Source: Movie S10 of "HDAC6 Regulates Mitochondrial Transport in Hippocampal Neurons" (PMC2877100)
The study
The authors culture hippocampal neurons (rat, according to the methods for mitochondrial isolation), film their mitochondria live, and test whether the tubulin deacetylase HDAC6 and the kinase GSK3β have a part in mitochondrial movement, using drugs that act on these enzymes.

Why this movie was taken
It is the one-hour recording before drug in a three-movie series; the next two cover the first and second hours after adding lithium chloride (LiCl, 10 mM), used as a GSK3β inhibitor. No LiCl is present here. Mitochondria are labelled by lentiviral MitoTurboRFP (red); nothing else is labelled. Single panel, widefield fluorescence, 63× oil objective, 37 °C. The paper says a segment of axon was imaged, but does not say which process in the field it is. One frame every 10 s; the printed clock (h:min:s) runs from 00:00:00 to 00:59:49. No scale bar is given.

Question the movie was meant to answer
In untreated neurons, do the labelled mitochondria along the axon move during the hour, and if so how many, how far, how fast and in which direction?

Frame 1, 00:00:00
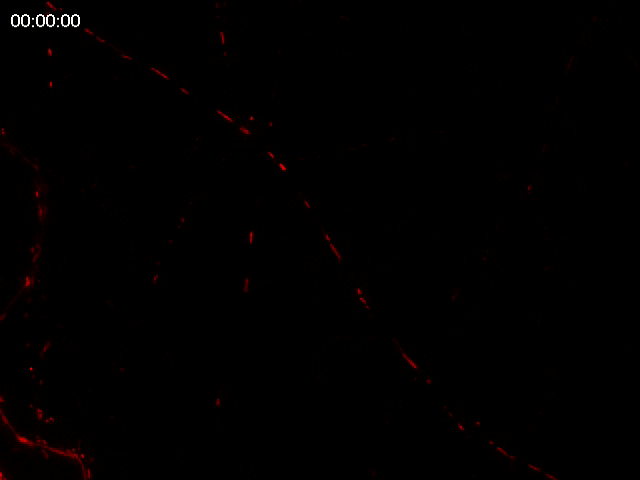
These hippocampal neurons distribute their mitochondria as separate organelles along thin processes, where they supply ATP and buffer calcium far from the cell body. In axons generally, microtubules point their plus ends outward, so kinesin-1, coupled through Miro and TRAK adaptors, carries mitochondria away from the soma and dynein brings them back. Many stay parked, some held by anchors such as syntaphilin. HDAC6 removes acetyl groups from α-tubulin, and GSK3β can act on motors and microtubule-associated proteins, so either enzyme could shift the balance between moving and parked. This hour, without LiCl, sets the baseline for that comparison.

At the start, one long process holds a nearly single-file row of MitoTurboRFP-labelled mitochondria, short dots to elongated rods lying along its axis with unlabelled gaps between them. That sparse arrangement suits an axon, and this is probably the imaged segment, though nothing marks it as such. A few dots lie just beside the line, so a second thin process may run alongside. Fainter neurites carry scattered mitochondria, while the crowded, nearly continuous label at one edge of the field may be dendrites or bundled neurites. The gaps give cargo room to travel visibly, but one frame cannot separate moving from parked mitochondria. With no soma identifiable, anterograde and retrograde cannot yet be assigned.

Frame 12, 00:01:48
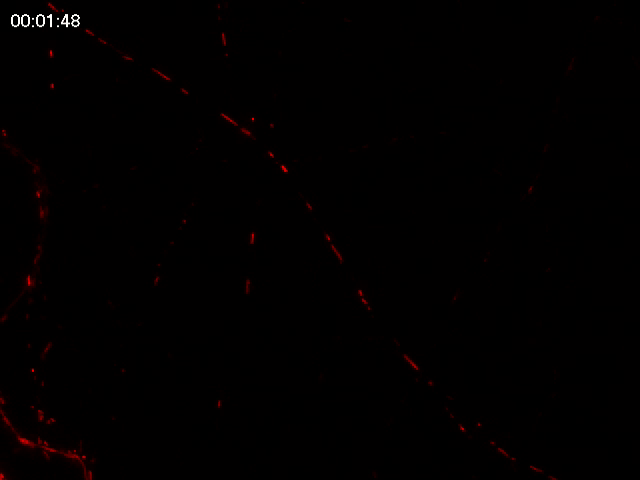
Most mitochondria in the presumed axon stay parked, which argues for anchoring or unproductive motors more than for ongoing transport. Their order and spacing barely change over 108 s, once the shift shared by the whole field is discounted. One rod creeps toward its neighbour and narrows the gap by only a fraction of its own length; that could be brief motor pulling or a shape change, and they do not visibly fuse. Near the far end of the row, a dim small mitochondrion slips past a parked rod and its dot neighbour from about 01:00, then pauses in the next gap, so the row is not wholly still.

In the fainter, curved neurite near the crowded edge, a small mitochondrion makes a motor-driven run. It is still at 17 s and has left by 37 s. It overlaps two brighter parked mitochondria in turn between about 50 s and 01:30, then emerges beyond them by 01:48. That is about four rod lengths one way in 80 s, too directed for jitter, and it passes the parked organelles without staying joined to them. Kinesin or dynein could power it; without the soma's position, the direction cannot say which.

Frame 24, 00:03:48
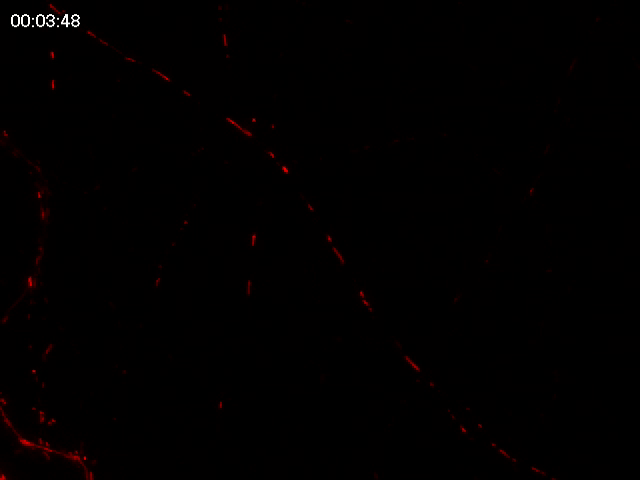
The runner from the curved neurite continues its motor-driven run and stops at a parked mitochondrion. It leaves the bend of the curved neurite at about 02:00 and follows a line leading straight to two stationary mitochondria near the presumed axon. It covers most of the distance by 02:48 and meets the nearer one by about 03:00, having travelled several times its own length in a minute without reversing. Its smooth track suggests a thin process that is otherwise unlabelled and joins the curved neurite.

After contact, the pair appears as one spot, then two stacked spots, then a single longer body. Docking end to end, overlap or fusion would all fit; without mixing of matrix label, fusion is unproven.

In the presumed axon, the creeping rod has now closed its gap and abuts its neighbour. The dim small mitochondrion near the far end of the row waits, then hops forward again between about 03:10 and 03:40, along a strand slightly beside the main row. The other members stay parked. Transport is therefore active in this culture, but in few mitochondria at a time, and it is interrupted by pauses.

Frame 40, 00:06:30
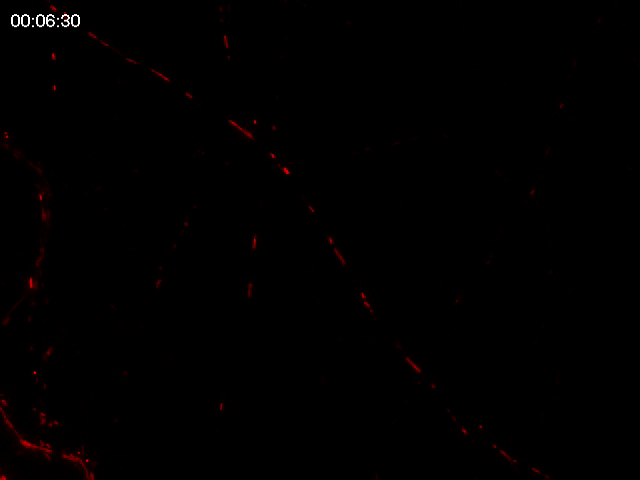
The mitochondrion that had docked beside the two parked ones resumes its run, so contact was a pause and not lasting fusion. After nearly two minutes of contact it separates at about 05:00, appears between the two parked organelles, overlaps the farther one and is beyond it by 05:20. The partner it leaves is a dot again. It keeps its original direction; in zebrafish axons too, paused mitochondria mostly continue the way they were going, and they pause more often near stationary mitochondria (PMC6579510).

In the faint neurite across the field from the crowded edge, a small mitochondrion makes a short run between 04:08 and 04:38. A dim elongated body shortens as a compact spot separates from it and settles farther along the same line, where it stays through 06:30. Without a soma its direction is unassigned.

The presumed axon keeps nearly all its mitochondria parked. The dim small one near its far end moves again from about 05:20, passes a parked dot and reaches the next parked group by about 06:20.

In the crowded neurites, a gap opens in the nearly continuous label from about 05:08, so mitochondria there also rearrange, by sliding apart, contracting or dividing.

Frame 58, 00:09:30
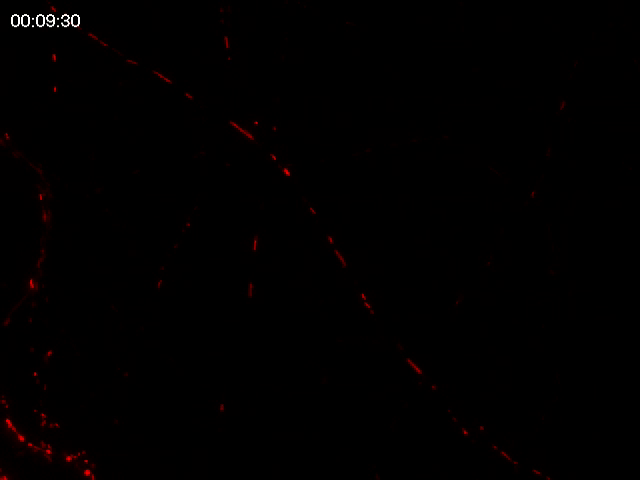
The mitochondria in the crowded neurites fragment or round up, a change of form rather than transport. Their long, nearly continuous label thins between bright knots by about 07:30, is a chain of separate beads by 08:00, and stays beaded through 09:30. The beads lie along the original path and are brighter than the thread they replace, so label condensed into them and the organelles were reshaped in place. The gap seen from 05:08 now looks like the start of this, which weakens sliding apart as its explanation.

Drp1-driven fission, or calcium-triggered swelling and rounding, could produce this within a minute or two. Beading of the neurite itself is also possible, since its membrane is unlabelled; overactivated glutamate receptors cause dendrite swellings with mitochondrial damage in rat hippocampal cultures (PMC11816953). Calcium overload, local damage or light stress might be the trigger, but nothing here reports it.

In the faint neurite across the field, a second small mitochondrion sets off at about 07:20 and reaches the newly parked one by about 08:00. The mitochondria of the presumed axon keep their shapes and spacing, with no clear long run among them, so the beading is local and the axonal row remains parked.

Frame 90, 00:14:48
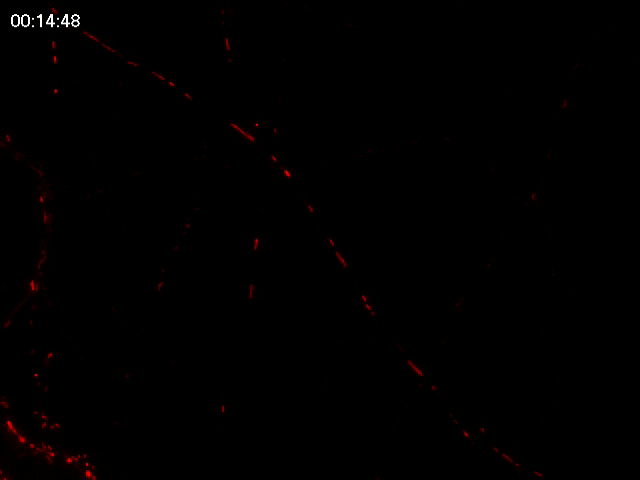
A long rod in the presumed axon separates into two in place, the first clear change of form in that row. The rod is still continuous at 10:18, narrows near one end by 11:18, and is two pieces by 12:08, a short one and a longer one that stay separated through 14:48. Constriction before the break suits Drp1-driven fission. If the rod was really two mitochondria lying end to end, their sliding apart would look similar. The short piece shifts by less than its length and neither runs.

A small mitochondrion enters the same end of the row at about 10:00 and works slowly past two parked ones by 14:48, lengthening or brightening each in turn. Away from the row, a dim mitochondrion travels along a faint neurite that crosses the presumed axon, from about 12:10 to the crossing by 14:30 and on beyond it. These separate tracks show that motors are active in several neurites.

Another small mitochondrion arrives beside the two parked ones near the axon. It is absent at 14:28 and present at 14:48, in line with them and beyond the pair, while both stay put. In the crowded neurites the beads persist, so that change is not a brief, quickly reversed swelling.

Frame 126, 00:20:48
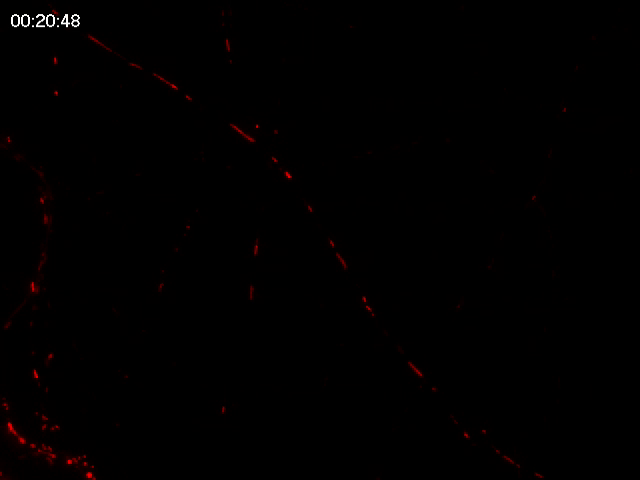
The thin process running past the two parked mitochondria now carries two mitochondria toward the curved neurite, opposite to the earlier run. The leader has passed both parked organelles by 15:48 and enters the curved neurite by about 16:30, at roughly four rod lengths per minute. The follower is between the pair at 16:48 and takes the same route. Both slow among the parked organelles, where the follower closes up; an elongated body, perhaps the two in tandem, leaves them by 20:30 and reaches the next parked dot at 20:48. Opposite runs on one route suggest that kinesin and dynein share these tracks, though microtubules of mixed polarity, as in dendrites, or two bundled neurites would let one motor do both.

The presumed axon shows its first sustained run. The small mitochondrion already working through the row reaches the next parked one by about 16:10 and stays with it. A second enters the same end at about 17:30 and advances steadily: extra label lengthens one rod at 18:48, fills the next gap at 19:48 and a further one by 20:48, over five rod lengths in all. Each parked neighbour brightens as it is passed and then recovers, so threading past explains this better than separate fusions. Most of the row stays parked.

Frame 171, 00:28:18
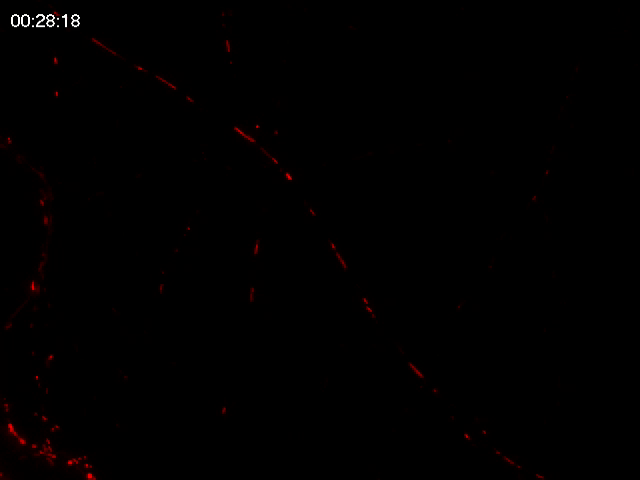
Motors keep one mitochondrion moving along the presumed axon while nearly all of its row stays parked. The organelle that entered at about 17:30 is past the divided rod by 22:40, pauses briefly in the next gap, and overlaps the longest rod from 24:10. It protrudes from that rod's far side until about 27:40, then fills the next gap at 28:18. The thin rod there has slid in; it is not a stretched neighbour. Pauses of minutes at parked organelles make it slow.

The two pieces of the rod that had separated by 12:08 lie joined again by about 27:30. Rejoining weakens simple fission as the explanation; contact, overlap or fusion would each look like this. Near the row's far end, a dot parked since the start leaves at about 26:00, passes a bright parked neighbour and runs the same way until about 27:50, so parking is reversible.

In the faint neurite across the field, a small mitochondrion is nearly still until 22:00, runs several times its own length in about half a minute and settles short of a parked neighbour by 23:20. The body seen at 20:48 beside the crowded neurites leaves its parked dot and enters the beads by 22:00, adding label there that shifts deeper in two steps.

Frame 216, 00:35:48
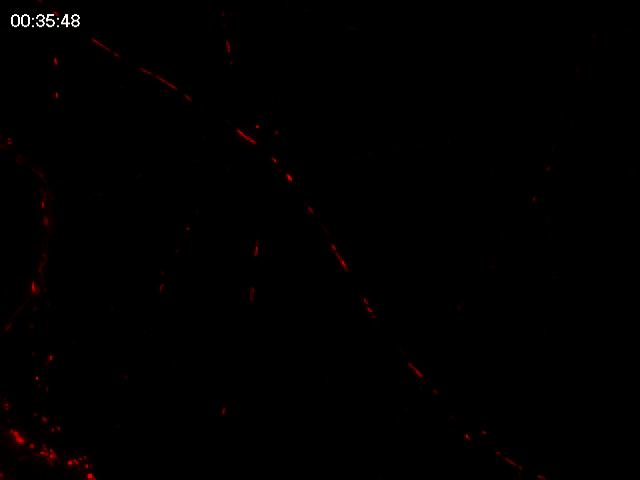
Motors carry two mitochondria in opposite directions along the presumed axon's row. The slow mover leaves its gap by 29:38, overlaps the next short mitochondrion at 30:48, lies beyond it at 32:00 and joins the following pair of rods by 33:18, where one end stays brighter through 35:48. That is about two-thirds of its time travelling, at a little over one rod length per minute.

A thinner mitochondrion comes the other way from the far end of the row at about 30:40. It passes parked rods and dots one after another, crosses the pair holding the slow mover at about 35:00 and is the faint label just behind that pair at 35:48. It moves more than twice as fast and hardly pauses. In an axon's uniform-polarity microtubules, this would mean kinesin for one and dynein for the other. However, it arrives on a strand slightly beside the one taken by the dot that left at 26:00, so two neurites may be bundled here.

Nearer the other end of the row, a short mitochondrion elongates to meet its rod neighbour, while most others stay parked. In the crowded neurites, the brightest elongated body becomes shorter and thicker between 29:38 and 30:48 and stays so, suggesting contraction or clustering rather than travel.

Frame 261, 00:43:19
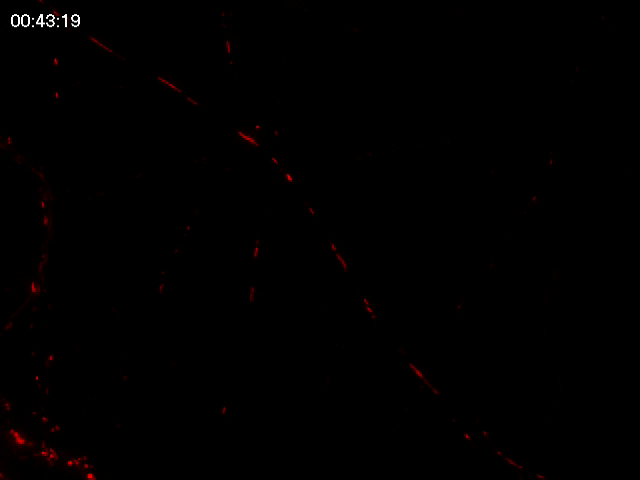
Motors now carry at least three mitochondria along the presumed axon's row, two one way and one the other, while most stay parked. The slow mover leaves the pair of rods at about 37:40, after a stay of over four minutes: the pair's gap reopens, the next short group lengthens at 38:19–39:39, the following gap holds faint label at 40:49, and the next rod lengthens at its near end by 42:01 and toward its far neighbour by 43:19. Leaving the pair argues against lasting fusion there.

The opposite-bound mitochondrion bridges two short mitochondria at 37:00, passes the longest rod at 38:19 and runs on to the near end of the row by about 42:00. Its steady pace is over twice that of the slow mover.

The short mitochondrion that had elongated toward its rod neighbour is a new starter. It leaves its place at about 36:20, slides through that rod by 38:20, lingers beside the next one, and is crossing the longest rod at 43:19. A parked organelle has thus become cargo, so the anchor or idle motor that held it is reversible.

At the edge of the crowded neurites, an elongated mitochondrion crosses quickly between about 40:00 and 40:50, so those neurites still carry traffic.

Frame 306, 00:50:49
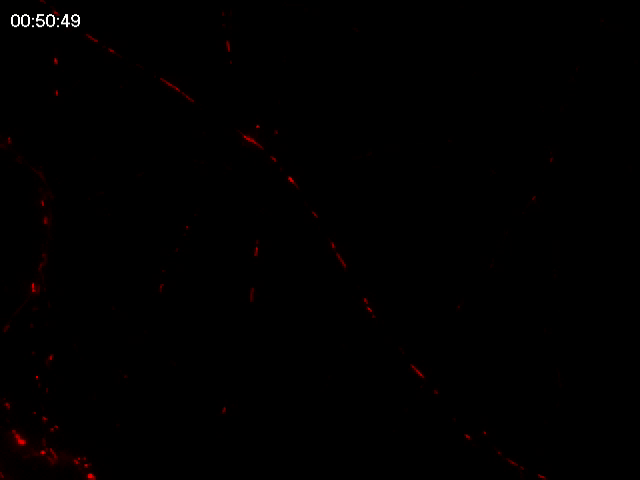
Motors keep three mitochondria moving the same way along the presumed axon while most of its row stays parked. The slow mover leaves the rod it had lengthened, which is short again with its dot neighbour separate. It reaches the next bright dot at 45:49–47:00, lies beyond it at 48:19 and is at the far end of the row by 50:49. Each passed organelle recovers, again suggesting passage without lasting fusion.

The former parked organelle clears the longest rod and settles against a bright dot, emerging on its far side at about 47:10 and stopping there.

A further mitochondrion enters the near end at about 44:20 and passes through the first rod, which trails a thin extension at 47:01 and remains as two main pieces afterward. The mover was already in transit, so it was not released by fission; its passage may have pulled two abutting organelles apart. It bridges the next rod and its short neighbour at 48:19, emerges beyond them at 49:39 and meets the longest rod by 50:49. That rod-neighbour pair still looks joined then, by contact, overlap or fusion. The pair beside the axon does not move.

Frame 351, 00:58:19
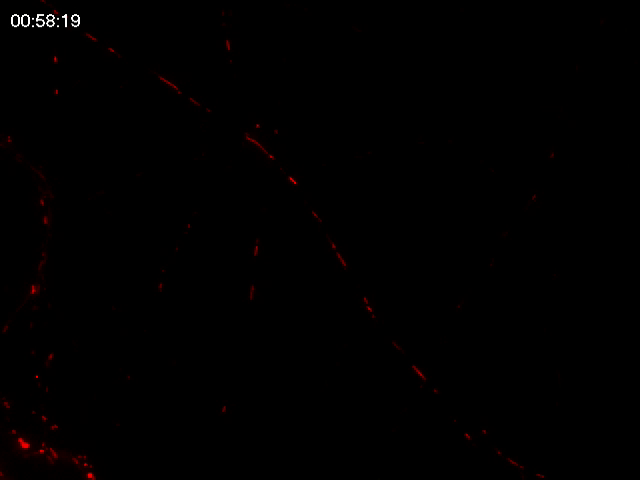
Motors keep feeding mitochondria forward along the presumed axon, with one short run the other way, while most of the row stays parked. The mover that met the longest rod at 50:49 reaches its dot neighbour at 52:01, waits until about 53:50, then sets off again. It lengthens the pair of rods farther along at 55:49 and is the thin rod filling a later gap at 58:19. That last stretch is about eleven rod lengths in four and a half minutes without a clear stop.

The faint spot in the gap at 54:39 moves oppositely and fast: it leaves the longest rod at about 54:30 and reaches the short mitochondrion behind it by 55:00. About a minute and a half later a small dot separates from the far side of that short mitochondrion and then stays put, perhaps the same organelle moved back, or a fragment. The rod and short neighbour that looked joined at 50:49 are separate by then, so their contact was not lasting fusion.

The mitochondrion parked at the bright dot resumes at about 57:00 and is passing the next short organelle at 58:19.

Most mitochondria in the faint neurites stay in place, and the crowded beads rearrange only slightly. Near its end, the baseline is sparse, intermittent transport past a largely stationary population, with anterograde and retrograde still unassigned.

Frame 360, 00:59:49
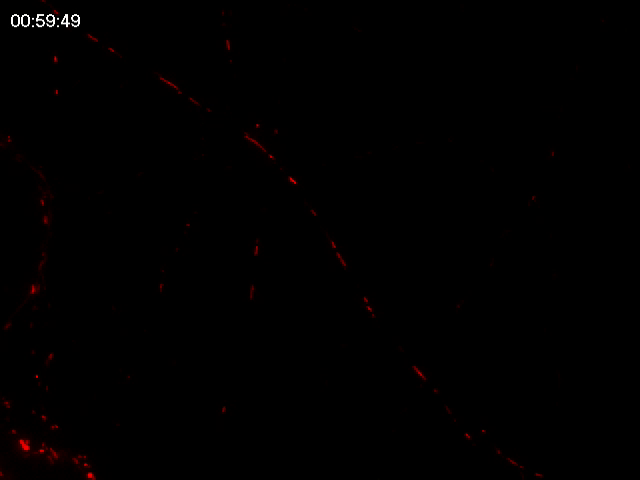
Motors carry a mitochondrion past a parked rod in the presumed axon, the clearest case so far of passage without lasting fusion. The thin rod in the gap at 58:19 has left by 58:39 as the next rod lengthens at its near end. The dot beyond lengthens at 59:19, and a thin body lies past it at 59:39–59:49, with both parked organelles restored. That is about four rod lengths in 90 s without a clear pause, much faster than the earlier slow mover.

A follower probably sheds from a short mitochondrion farther back, crosses the next gap and reaches the following pair by about 59:00. The rod and dot joined at 58:19 also separate again, while the suspected third mover stays put, favouring a parked organelle or fragment.

The hour without LiCl thus ends with sparse traffic, mostly one way along this process, past a largely parked row. Without a soma, neither kinesin nor dynein can be assigned.

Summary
These neurons keep most axonal mitochondria parked, probably by anchors or idle motors, while microtubule motors move a few at a time. In the presumed axon, a row of about twenty mitochondria largely held its order for the hour. Early clear runs were in thin neurites: one mitochondrion left the curved neurite at about 00:30, docked beside a parked one from 03:00 to about 04:50, then ran on the same way. Two others took that route in the opposite direction from 14:48 and entered the crowded neurites by about 22:00.

In the presumed axon, one slow mover crossed almost the whole row between 17:30 and 50:49, passing parked neighbours and waiting minutes at two of them. A faster mitochondrion travelled the opposite way from about 30:40 to 42:00. A formerly parked mitochondrion set off at 36:20, and another entered at 44:20 and was still running at 59:49. Passed organelles regained their shapes, which argues against lasting fusion. One rod separated into two by 12:08 and its pieces lay together again by 27:30, so fission is not established. In the crowded neurites, nearly continuous mitochondria became beads between 05:08 and 08:00 and did not recover.

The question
Largely answered, in relative units. Some mitochondria do move along the presumed axon, but most stay parked. I count about eight movers: four long ones (three one way, one the other), and four that are small or only briefly followed (three forward, one back). The long ones cover about 13 to 33 rod lengths. The slow mover averages about one rod length per minute including pauses. The opposite mover makes about 2.7, as does the last forward one once it restarts at 53:50. Runs in thin neurites reach about four. Without a scale bar I cannot give µm/s. A moving minority with frequent pauses also fits cultured rat hippocampal axons, where speeds near 0.6 µm/s were similar in both directions (PMC3407799). Most traffic here goes one way, but anterograde and retrograde remain unassigned because no soma or axon marker is visible. Near one end the row resolves into two strands, so it may be two bundled neurites, and opposite runs need not share an axon.

The drug comparison has a problem: the file deposited as the first LiCl hour (Movie S11) is this same recording, frame for frame. I therefore cannot verify from the movies that this hour is the one before LiCl. The second LiCl hour (Movie S12) shows the same field with visibly more traffic, though its brighter image also reveals more dim movers.

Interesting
First, mitochondria in the crowded neurites bead by 08:00 and look clumped by 43:19 and 59:49, while the axonal row keeps its rods. Local calcium overload, light damage or degeneration could cause this. The beading is clear; its cause is a guess. Calcium imaging, a membrane marker, Drp1 inhibition and lower light would test it.

Second, movers pause beside parked mitochondria and then go on, mostly the same way, as reported in zebrafish axons (PMC6579510). I am confident of passage, but not of whether a brief "kiss-and-run" fusion exchanges matrix contents. Photoactivatable matrix GFP in single mitochondria would distinguish overlap from mixing.

Third, parking is reversible. A short mitochondrion in place since the start left at 36:20 and became a long-distance mover, a far-end dot left at 26:00, and the longest rod crept over half its own length between 06:30 and 59:49, in the main traffic direction. Anchor release or renewed motor pulling could explain this. The departures are clear; the creep could partly reflect reshaping. Syntaphilin knockdown, which raised the motile share from about 25% to 55% in cortical neurons (PMC4930613), and single-organelle photolabelling would test it.

